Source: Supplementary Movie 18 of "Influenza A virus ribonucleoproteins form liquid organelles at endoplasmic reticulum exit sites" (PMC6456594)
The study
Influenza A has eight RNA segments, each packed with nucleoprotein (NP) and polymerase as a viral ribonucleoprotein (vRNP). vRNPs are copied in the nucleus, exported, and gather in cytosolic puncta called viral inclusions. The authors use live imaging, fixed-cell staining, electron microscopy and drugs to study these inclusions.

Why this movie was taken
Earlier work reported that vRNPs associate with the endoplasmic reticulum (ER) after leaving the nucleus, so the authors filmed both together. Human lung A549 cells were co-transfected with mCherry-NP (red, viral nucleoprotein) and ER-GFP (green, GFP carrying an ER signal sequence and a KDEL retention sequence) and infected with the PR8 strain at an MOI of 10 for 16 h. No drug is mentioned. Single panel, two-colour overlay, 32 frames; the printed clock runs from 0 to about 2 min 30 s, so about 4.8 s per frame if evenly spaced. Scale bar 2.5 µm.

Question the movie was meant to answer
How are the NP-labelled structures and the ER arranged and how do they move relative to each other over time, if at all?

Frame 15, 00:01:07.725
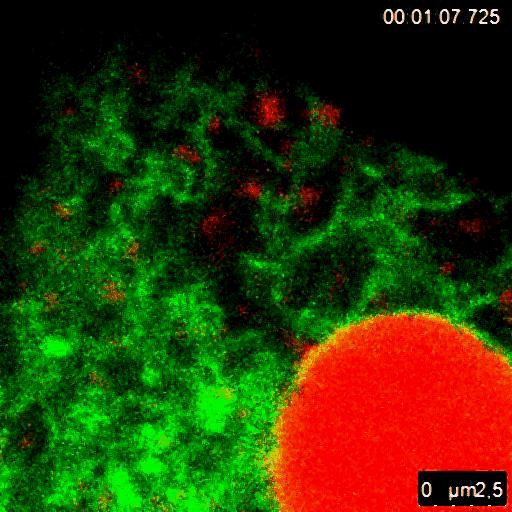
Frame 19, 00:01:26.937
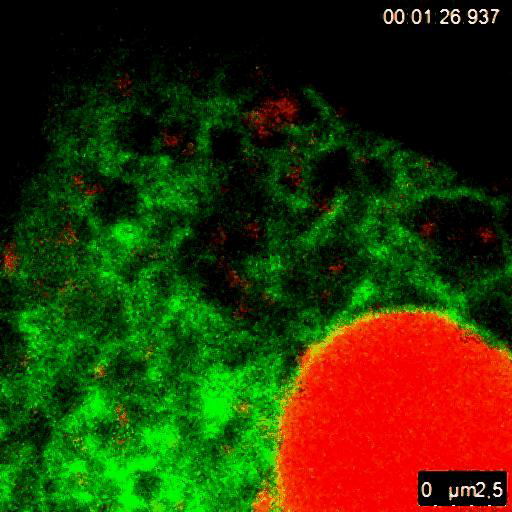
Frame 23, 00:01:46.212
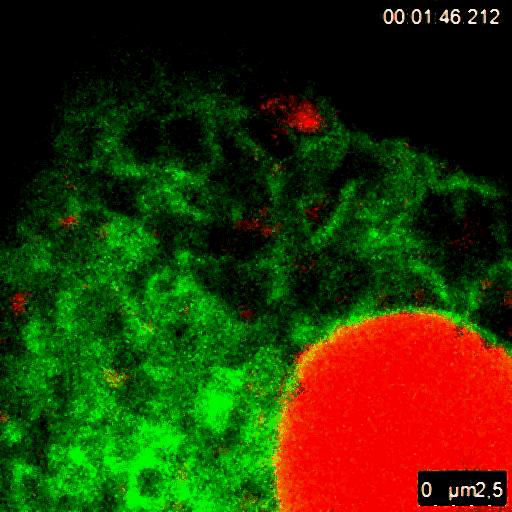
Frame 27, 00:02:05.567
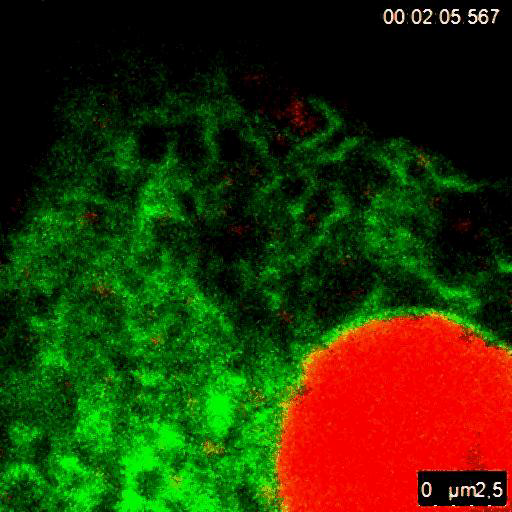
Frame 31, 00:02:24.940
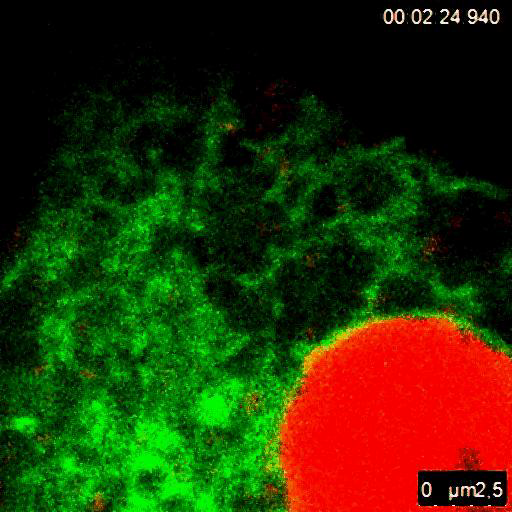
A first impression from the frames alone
A nearly straight ER strand becomes a hook open toward the inclusion after the inclusion moves against it, then outlasts its NP. Seen: a short, nearly straight ER strand stands at the margin in frames 16-22. The inclusion's bright core moves onto its site in frame 23. From about frame 26 the ER there is a hook whose concave side faces the NP, with a small NP-ER overlap at its base in frame 28. The NP breaks up and fades while the hook lasts to about frame 30. Inference: the inclusion may bend the tubule by wetting or adhesion (capillary force), or the ER may be cupping and dividing the inclusion, or motors may move both. Condensates can bend membranes in other systems. Whether it is the same strand throughout is uncertain.

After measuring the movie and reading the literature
ER bay preceded the blamed viral contact
A strand of endoplasmic reticulum looks as if a touching influenza inclusion bent it into a hook, but in this single event it already walled a hook-like bay before that touch, so the movie does not show that the inclusion shaped it.

The cause of the hook cannot be tested here: there is no uninfected live ER movie, one optical plane, 4.8 s between frames and one event. What can be tested is the order of events.

The first reader saw a straight ER strand become a hook facing an inclusion after the inclusion touched it. The strand, the frame 23 contact and the late hook are real. But in 7 of 7 frames before that contact (16-22) the strand is already the outer wall of a bay, closed below by an ER sheet and open toward the inclusion. Turn and bay area overlap before and after. With traced ends jittered, path/chord and arm sag do not differ in pooled frames (7 v 7, p 0.21 and 0.38).

Three results go against a simple dismissal. Green brightness alternates between frames, and when frames are split, even ones show the arm becoming rounder (2.8 to 5.8 px, 4 v 4, p 0.029 uncorrected) while odd ones do not. NP had also filled much of the bay site earlier, 56-69% in frames 9-11 and 24-40% in 14-15, so an older contact could have shaped it. And a short shift of about 0.2 µm coincides with frame 23, although the apex lies almost as far out in frame 27 without contact.

Against shaping by NP, the bay stays open with 0-6% NP in frames 16-21 and little in 28-30. In Movie 17 one straight strand curls over frames 57-60 and holds, with no NP in its concavity from frame 50 until 66. That case is not fully clean: NP lay on the outer side until frame 56 and left as the strand curled. Across curved ER windows in two cells, NP shows no concave-side preference, with strong NP on that side in 11 of 29 and 36 of 72 cases; injected spots are recovered. Windows overlap and are not independent events.

The hook outlasting its NP is explained more simply: NP falls 86% here and 88% in a separate region while ER signal is steady.

The paper reports matched ER and inclusion movement and leaves the driver open; its Fig. 5b shows only frames 7-12. PMC10695400, the nearest paper, reports contact, sliding, fusion and division on the ER. Only a possible rounding in one event is left, and it is not established. I hold ordinary ER movement around an existing bay at about 70%, as inference. Fast 3D imaging of many contacts with an uninfected control would decide.

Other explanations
1. NP shapes the strand by wetting or adhesion, including earlier contacts in frames 9-15 (about 10%). For: early occupancy, even-frame rounding, precedent in model membranes (PMC11214096). Against: bay persists with 0-6% NP in frames 16-21 and with little NP in 28-30, no concave-side preference.
2. Inclusion pushes the strand briefly and it recoils (about 10%). For: apex shift of 7-8 px (about 0.2 µm) in frame 23. Against: one frame; a similar apex position in frame 27 without contact.
3. ER cups and divides the inclusion (about 5%). For: NP fragments in 27-28; ER tubules mark P-body division (PMC10088059). Against: NP fragments and rejoins earlier; loss matches the cell-wide fade.
4. Different strands or focal change produce the apparent sequence (about 5% as the whole cause, larger as a contributor). For: 4.8 s gaps, one plane, alternating brightness, faint strand in 23. Against: tip and apex mostly stay within about 10 px.
NP fade as dissolution is separate and unlikely: 86% here, 88% elsewhere. Bleaching is the simplest cause but was not tested separately; the nuclear red reading of 246 falling to 2 in frame 32 shows the red display is not quantitative.

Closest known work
Nearest: PMC10695400 (opened by passages): Rab11a inclusions contact, slide, fuse and divide on the ER in live infected cells, with a mock ER movie. Same: contact and movement at the ER. Differs: no tubule bending in the passages read. What is left as new is only a possible rounding in one event, not established.
PMC6456594 (source, passages and figures opened): same movie, matched movement, no strand shape change.
PMC10088059 (opened by passages): ER tubules mark P-body and stress granule division; different condensates.
PMC5680169 and PMC12286409 (opened by passages): infection remodels ER tubules or sheets, shown in fixed cells in the passages read.
PMC11214096 (opened by passages): droplet wetting reshapes nanotubes in vesicles; no live ER test.
PMC11525194 (abstract only): condensates bend endosome membranes in plants.

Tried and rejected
First orientation test (maximum red, fixed threshold) was saturated by haze in Movie 17; replaced by per-frame normalised contrast with injected spots. It did not always pick up the hook itself, so it addresses a general rule only. Quadratic arm fits were unstable: 10 px radius at frame 21 and 9-10 px at 24-25, but near straight at 22 and 28; not relied on. Drift: y at most 0.2 px; apparent x shift about -4 px by frame 24, probably the nuclear edge; too small to create the hook. Repeated frames not found, adjacent-frame difference 11-17 grey levels through frame 31. My first claim that the bay existed before any NP contact was withdrawn after a check, and the Movie 17 hook as a fully NP-free case was narrowed after a check.

